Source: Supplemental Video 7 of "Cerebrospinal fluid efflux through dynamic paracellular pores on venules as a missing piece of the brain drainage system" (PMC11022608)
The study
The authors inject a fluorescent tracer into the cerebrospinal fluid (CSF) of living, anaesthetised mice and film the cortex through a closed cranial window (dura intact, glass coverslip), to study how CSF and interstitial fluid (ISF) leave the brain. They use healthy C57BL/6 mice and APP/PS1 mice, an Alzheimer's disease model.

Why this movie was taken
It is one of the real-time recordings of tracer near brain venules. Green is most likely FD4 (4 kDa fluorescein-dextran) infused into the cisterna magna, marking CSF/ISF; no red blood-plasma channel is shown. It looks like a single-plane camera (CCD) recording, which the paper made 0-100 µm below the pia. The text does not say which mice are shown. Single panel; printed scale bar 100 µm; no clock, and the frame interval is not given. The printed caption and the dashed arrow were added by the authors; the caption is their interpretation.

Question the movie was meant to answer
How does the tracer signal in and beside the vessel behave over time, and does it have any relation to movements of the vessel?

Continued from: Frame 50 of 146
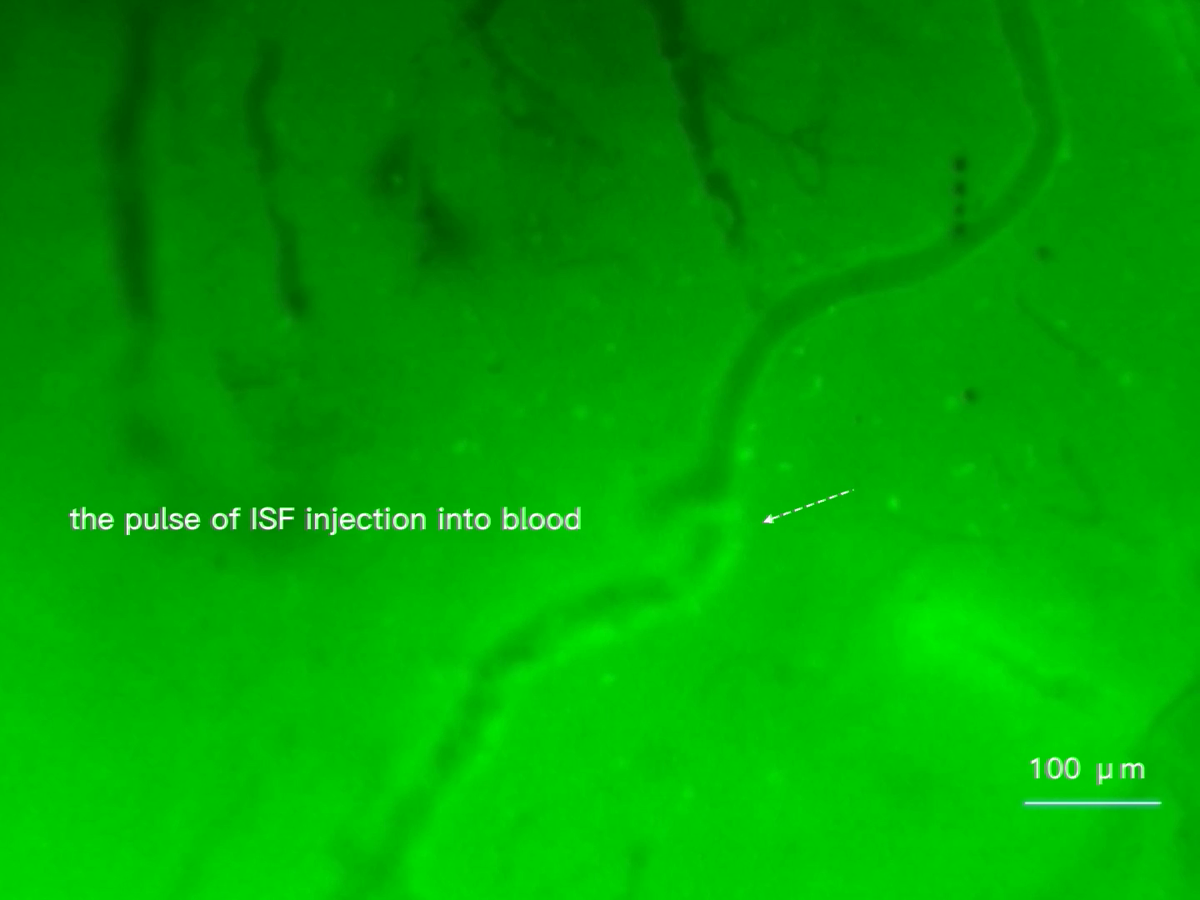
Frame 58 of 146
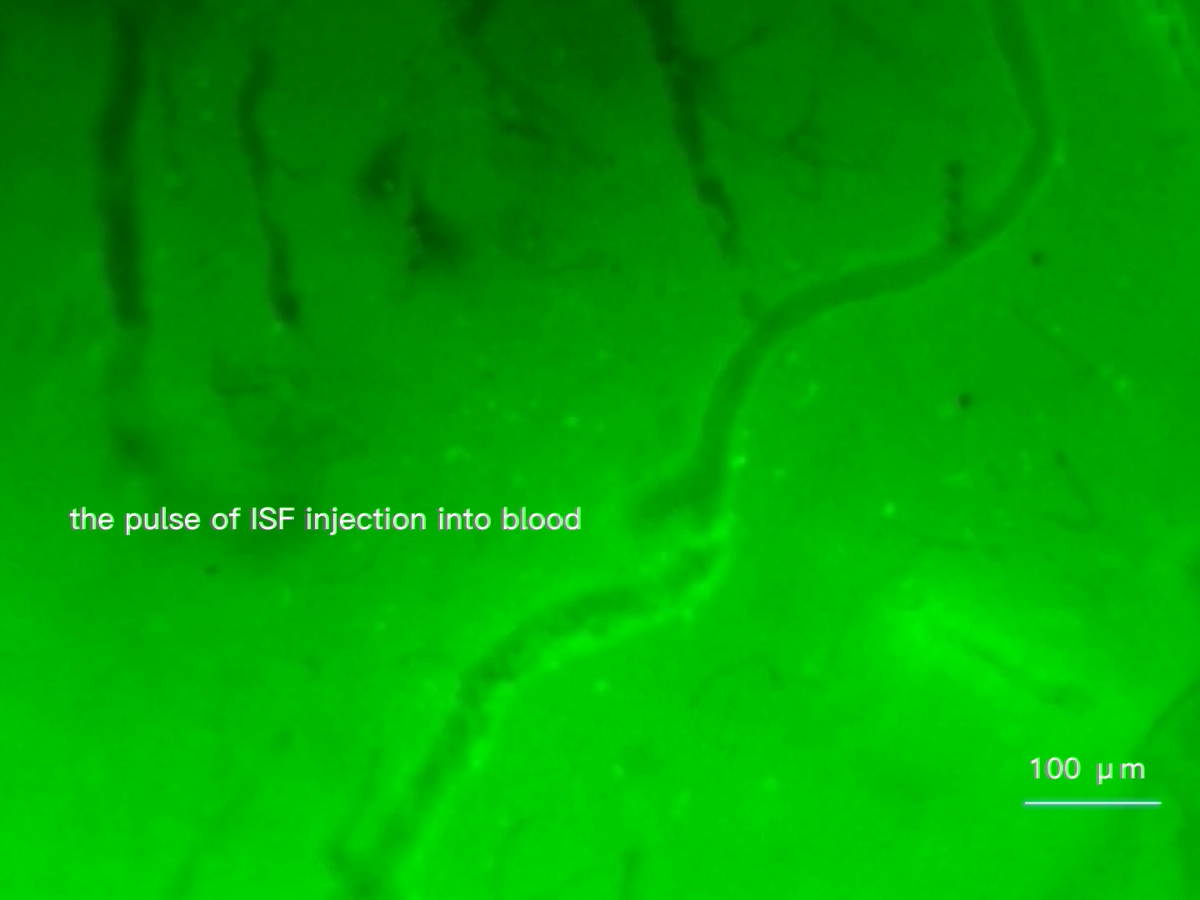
The cortex settles back to almost exactly where it lay before the earlier displacement, and the venule's blood resumes its forward flow. A small settling of 1-2 µm comes first. In the last step, the far dark vessels then return by about 7 µm and the venule's neighbourhood by about 4 µm. The far vessels sharpen while fine branches near the venule that had come into focus fade again, so depth or tilt changes too. A shift that reverses fully suits a breath or body movement.

Tracer-rich fluid still separates the dark blood columns at the junction. As the lower blood advances about 5 and then 9 µm, the streak becomes more oblique, its inner end drawn downstream. It persists through both shifts, so moving the tissue back does not abolish it.

Below, the venule's blood is coarsely mottled again with a ragged bright margin. Because this returns with the shift, the smoother, thinner core was mainly a focus effect. No clear calibre change accompanies the movement.

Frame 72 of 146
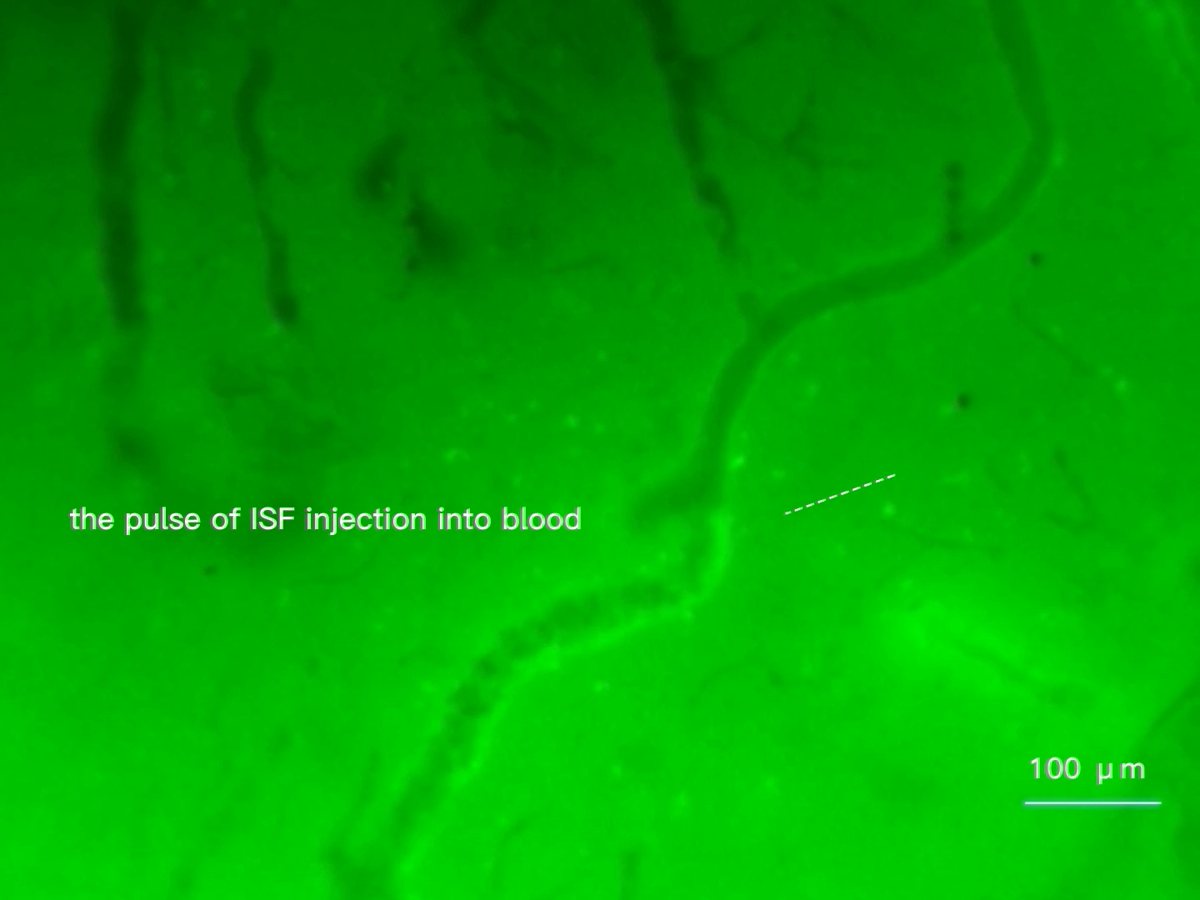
The venule runs through another exchange of bright fluid and dark blood at the junction, in the same order as before. The lower column moves away at about 7-9 µm per new image, and its end clears the bend while the oblique streak widens behind it. Dim blood then bridges the pale gap along the inner side of the outer band. By the current frame the flow has slowed to about 3 µm per image and the bridge is breaking up: bright fluid reappears beneath the branch, while a dim patch remains in the bend.

The clumps in the lower column differ from those of the first round, so this is a new event and not repeated footage. Its timing, again as flow slackens, suggests that bright fluid spreads across whenever the red-cell stream weakens. Plasma, entry through the wall or a vessel out of focus could each supply it.

Tissue near the venule stays still, but the far vessels shift by about 1.3 µm in the step when the bridge breaks. The venule's width does not visibly change, so obvious vasomotion is not needed.

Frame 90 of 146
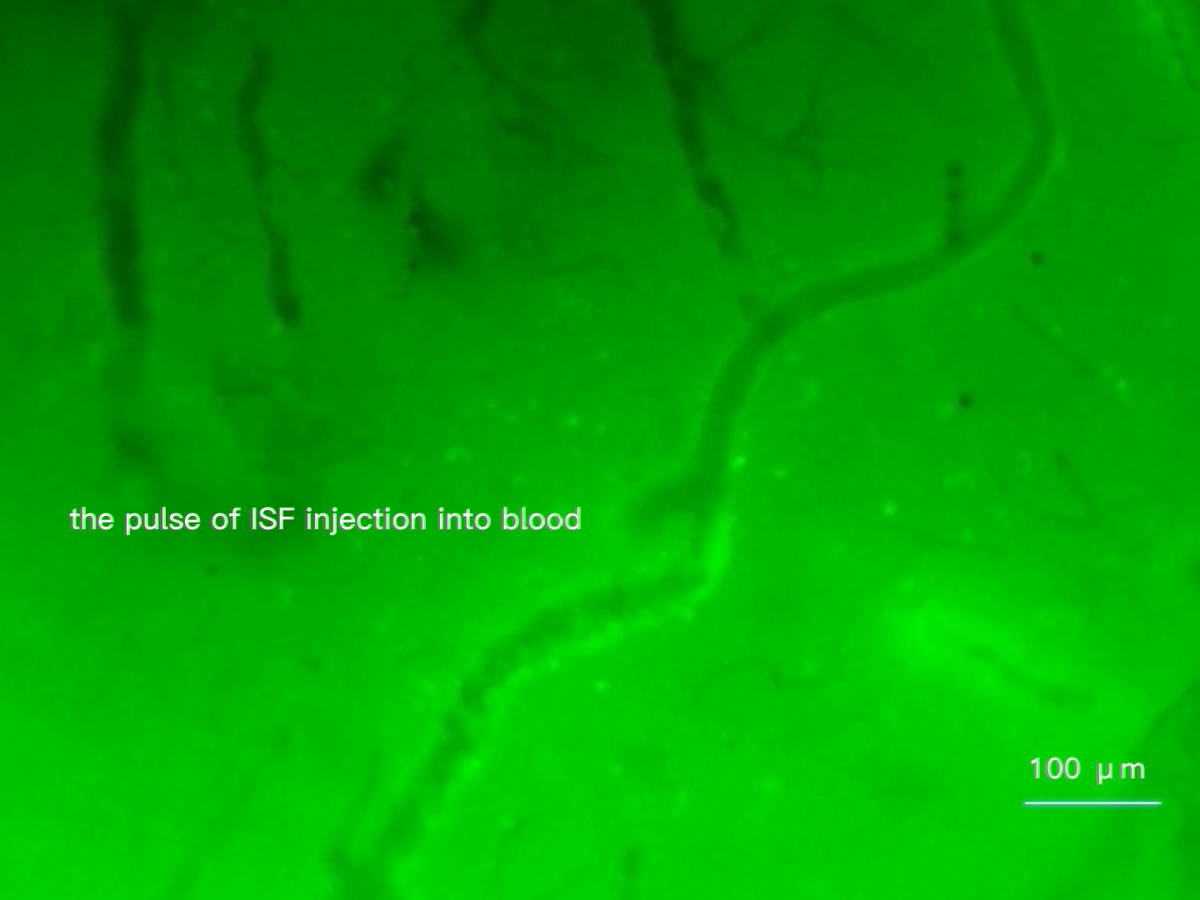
The venule goes through the junction sequence a third time, again starting at the outer wall opposite the side branch. While the lower blood almost stands still, a narrow tracer-bright streak sharpens there and cuts off the dark blood in the bend. Flow then picks up, from under 2 to about 7 µm per new image. The end of the lower column withdraws by roughly 20 µm, leaving a wider bright gap. By the current frame, a faint dim strip crosses the gap along the inner side of the outer band, probably the start of another blood bridge.

The streak comes first and the withdrawal follows, but the whole column moves off together, so it need not be pushed by the bright fluid. Blood flow downstream would carry it away and draw in whatever lies at the junction. That could be a plasma-rich stream from the branch or an unseen vessel, or ISF entering through the wall. The fixed starting place still needs explaining by one of these.

The wall and surrounding tissue stay nearly still while the gap widens, and no visible calibre change drives it.

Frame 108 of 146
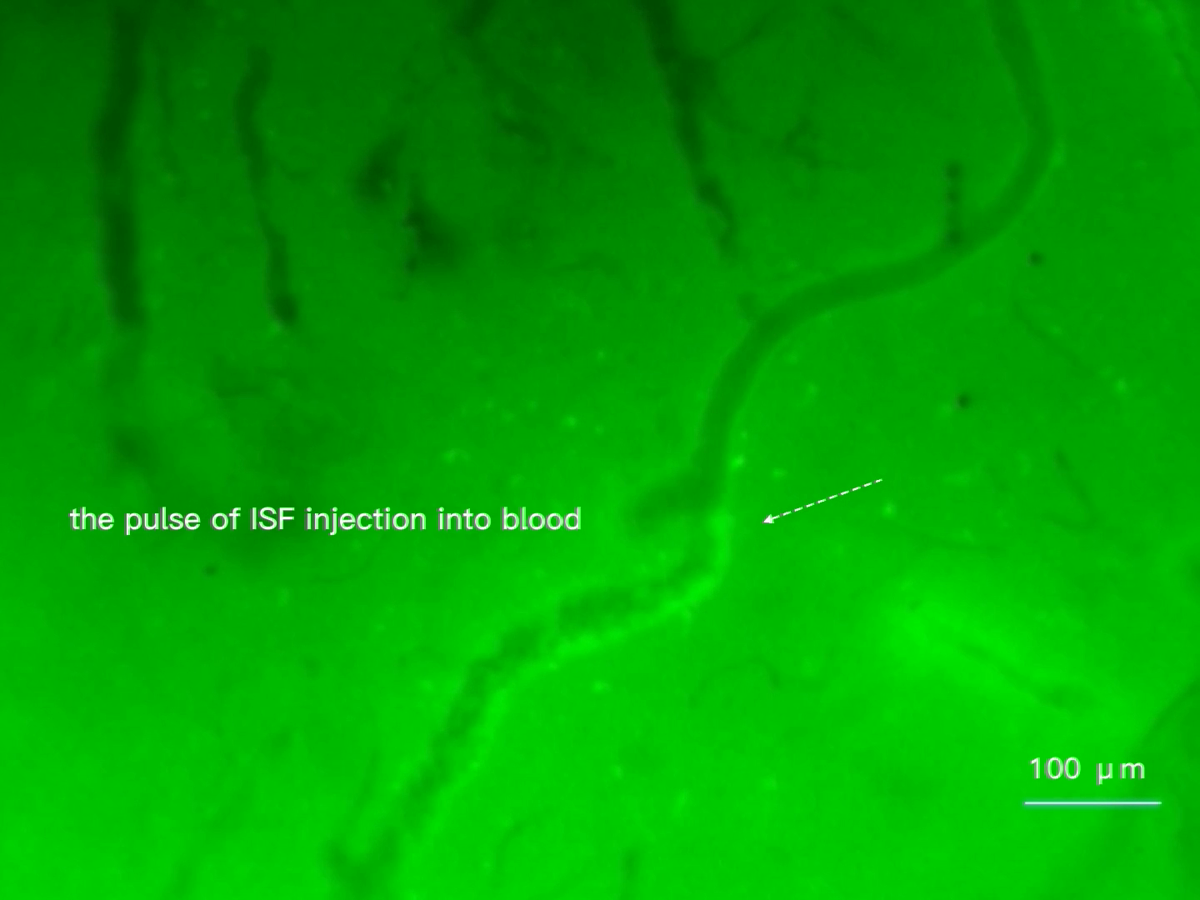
Blood completes the bridge that was just starting, and tracer-rich fluid then cuts through it again, opening a fourth round at the same site. The strip along the inner side of the outer band darkens and broadens until red-cell-bearing blood joins the upper course to the bend. Meanwhile the lower column moves away from the junction at about 7 µm per new image, its dark clumps and pale gaps travelling together. In the last step that flow stops, the bridge pales beneath the branch, and a short bright streak sharpens at the outer wall, leaving dark blood stranded in the bend.

This is the fourth time a streak has appeared as the flow below slackened or reversed, about 31 frames apart on average. The far vessels shift by about 1 and then 1.6 µm in the last two steps, as they did by 1-2 µm around earlier streaks, so a rhythmic body pulse probably acts on both blood and tissue.

The authors' arrow marks the streak's origin but does not show whether fluid crosses the wall there or arrives as plasma. The junction's wall does not share the tissue shift, and no calibre change is visible.

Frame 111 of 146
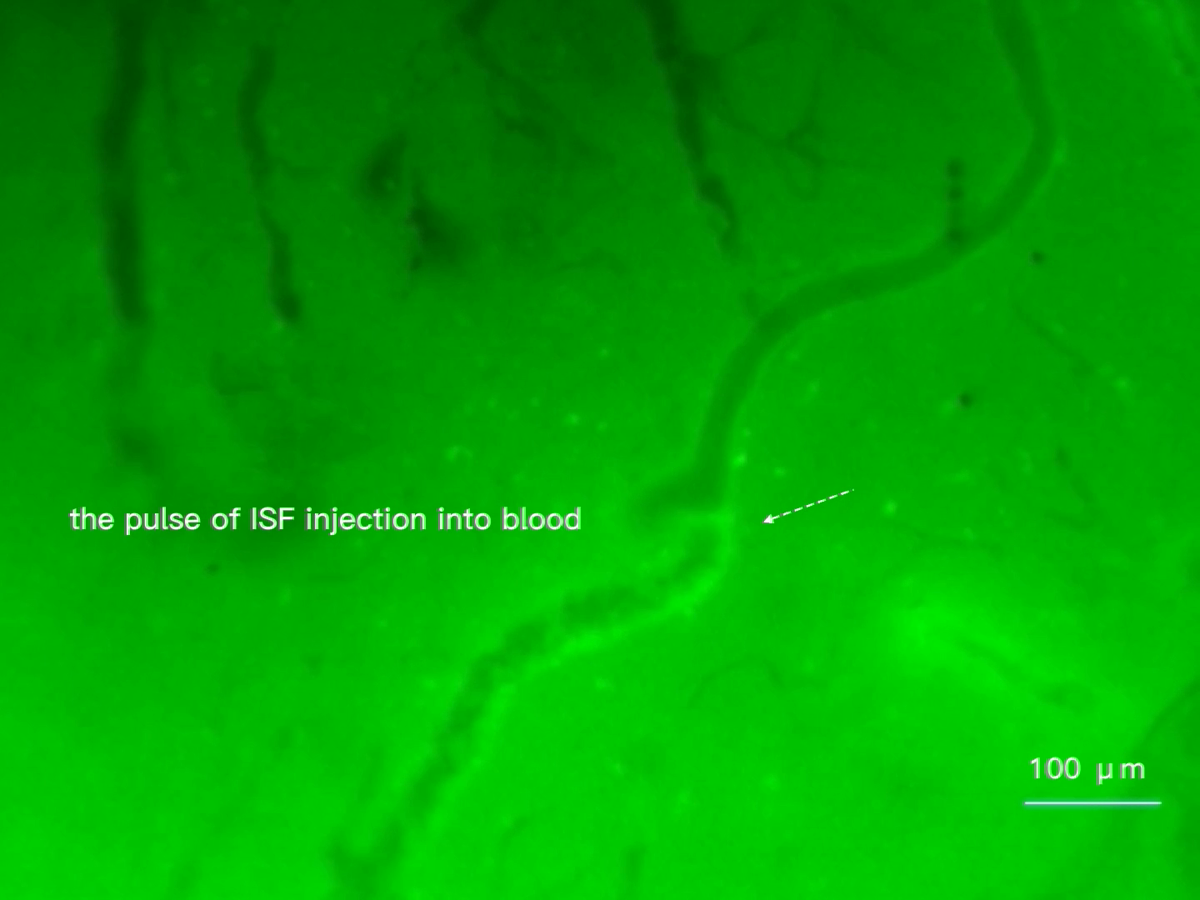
Tracer-rich fluid has now extended across the venule beneath the side branch while the blood below slips backward, carrying the fourth round past its starting spot at the outer wall. The junction holds its pattern, probably as a repeated image, until the last step. The lower column then moves about 3 µm back toward the junction. A narrow bright streak runs inward from the wall and cleanly separates the dark blood of the upper course and branch from the column in the bend. That column still reaches almost to the streak, so separation again comes before any withdrawal.

A thin sheet of plasma spreading across as the red-cell stream halts would fit this sequence, as would fluid entering at the wall; the fixed starting point does not choose between them.

The distant vessels shift by about 2-3 µm in the same step, and the venule's surroundings by about 1 µm. The cortex moved in this way at the second round too, so movement and streak may share a cause. The venule's width does not visibly change.

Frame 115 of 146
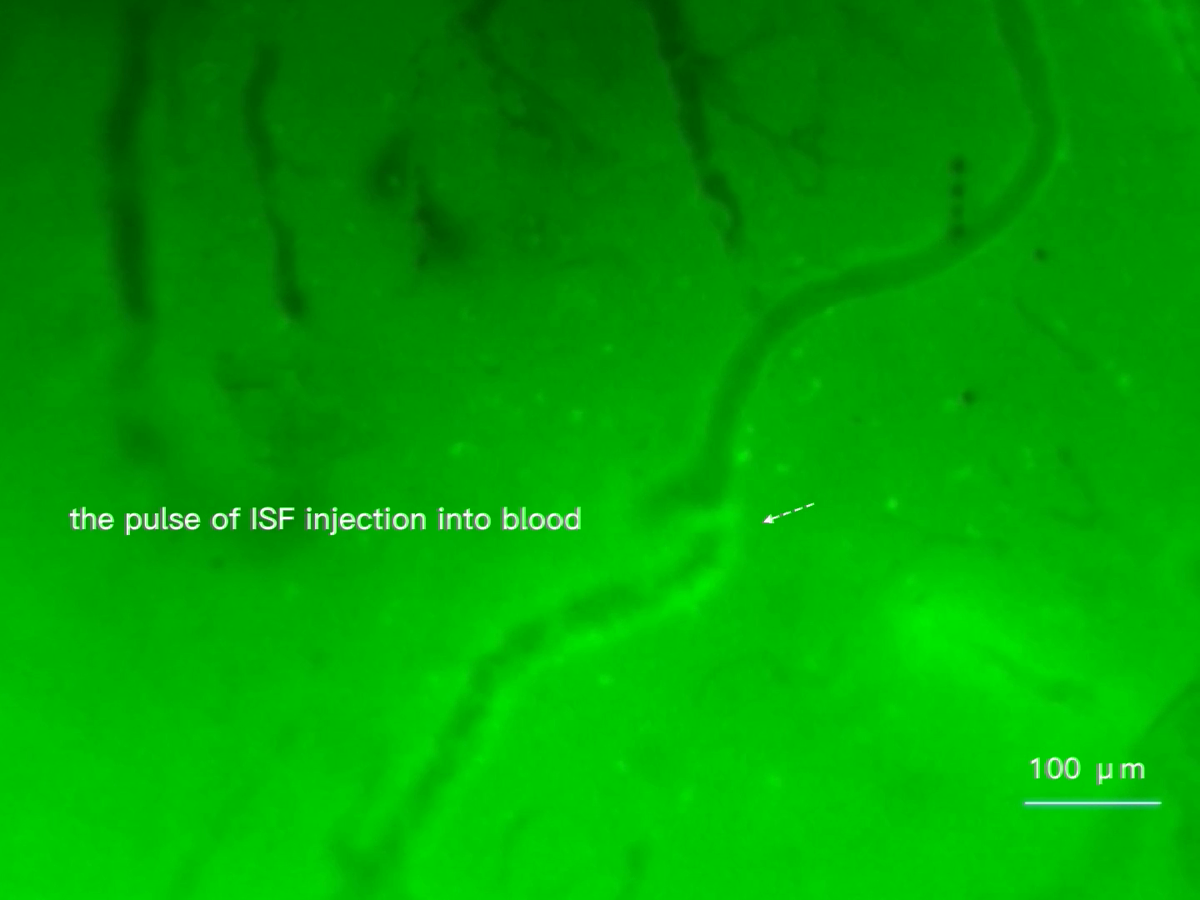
The cortex moves as a whole again while tracer-rich fluid still divides the venule's blood at the junction. Everything holds still, probably as a repeated image, until the last step. The distant dark vessels then shift by about 4-5 µm and the venule's neighbourhood by about 3 µm in the same direction. Breathing or a small body movement remains the likeliest cause, with some tilt or depth change, because a row of dark beads in a small side vessel sharpens. Those beads are probably red cells, singly or in clumps.

The streak was open before this step and survives it, becoming wider and softer beneath the branch as the lower blood begins to move forward again by about 2 µm. The blood in the bend appears as a smoother, thinner core beside a broad bright margin, as it did during the earlier large shift, which fits a loss of focus there.

The order of streak and then large tissue shift is that of the second round, about 65 frames earlier, while the round between lacked the large shift. The clumps differ, so this is a separate event, perhaps a slower body rhythm spanning two junction pulses. The venule shows no clear calibre change.

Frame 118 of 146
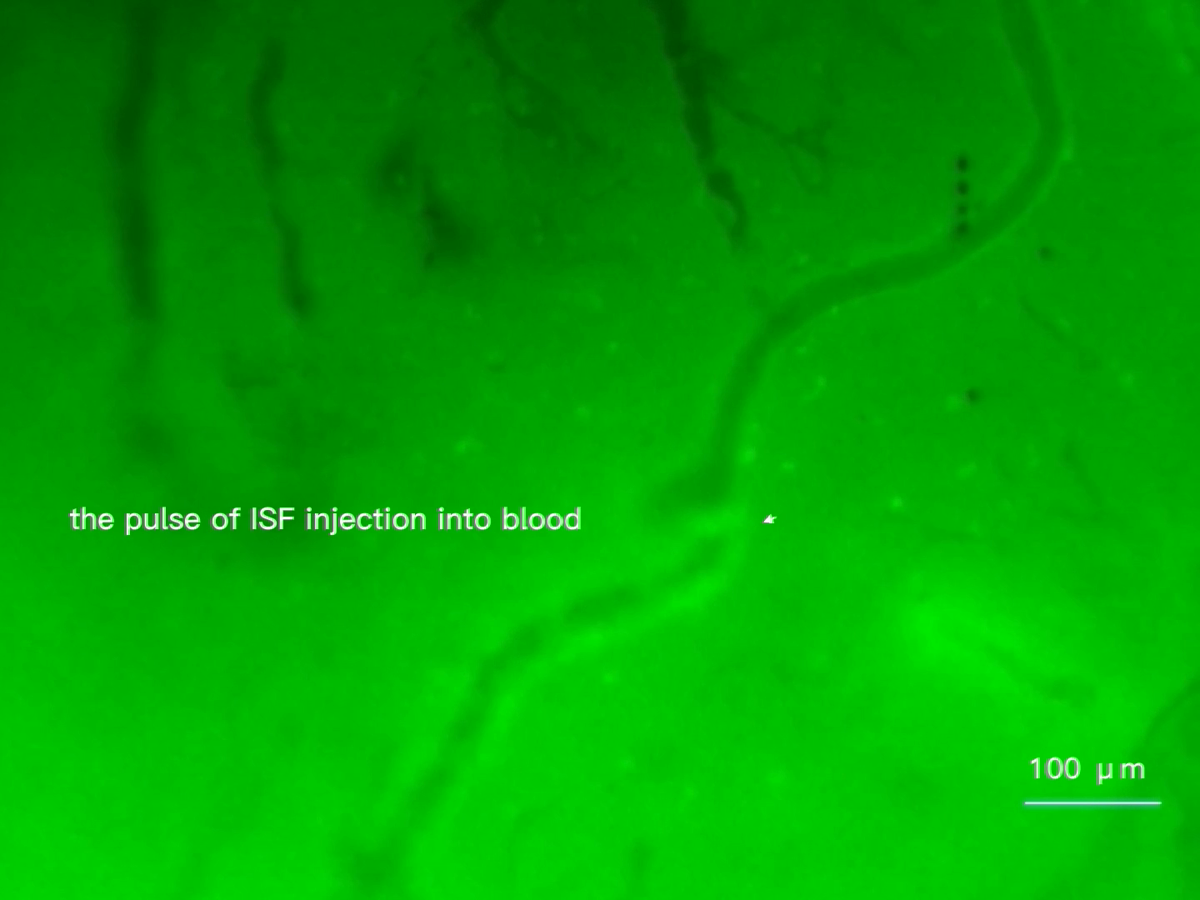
The cortex moves farther in the same direction, and tracer-rich fluid still divides the venule's blood beneath the side branch. Tissue and lumen hold still, probably as repeated images, until the last step. The distant dark vessels then shift by about 5 µm and the venule's surroundings by about 3-4 µm. One distant vessel end softens while the dark beads sharpen, so slight tilt or depth change again accompanies the movement. Breathing or body motion still fits best.

The bright gap moves with the junction and stays open, and the lower blood regains speed, advancing about 4 µm. The blood column in the bend looks thinner and more even beside a continuous bright margin, most simply because that part of the vessel is out of focus.

The beads keep the same number, spacing and place in their side vessel as in the earlier large shift, while blood in the venule has flowed well past them. If they are red cells, as I suggested, they are stalled; fixed kinks or narrowings of a small vessel could look the same.

The venule's width does not clearly change, so vasomotion is not evident.

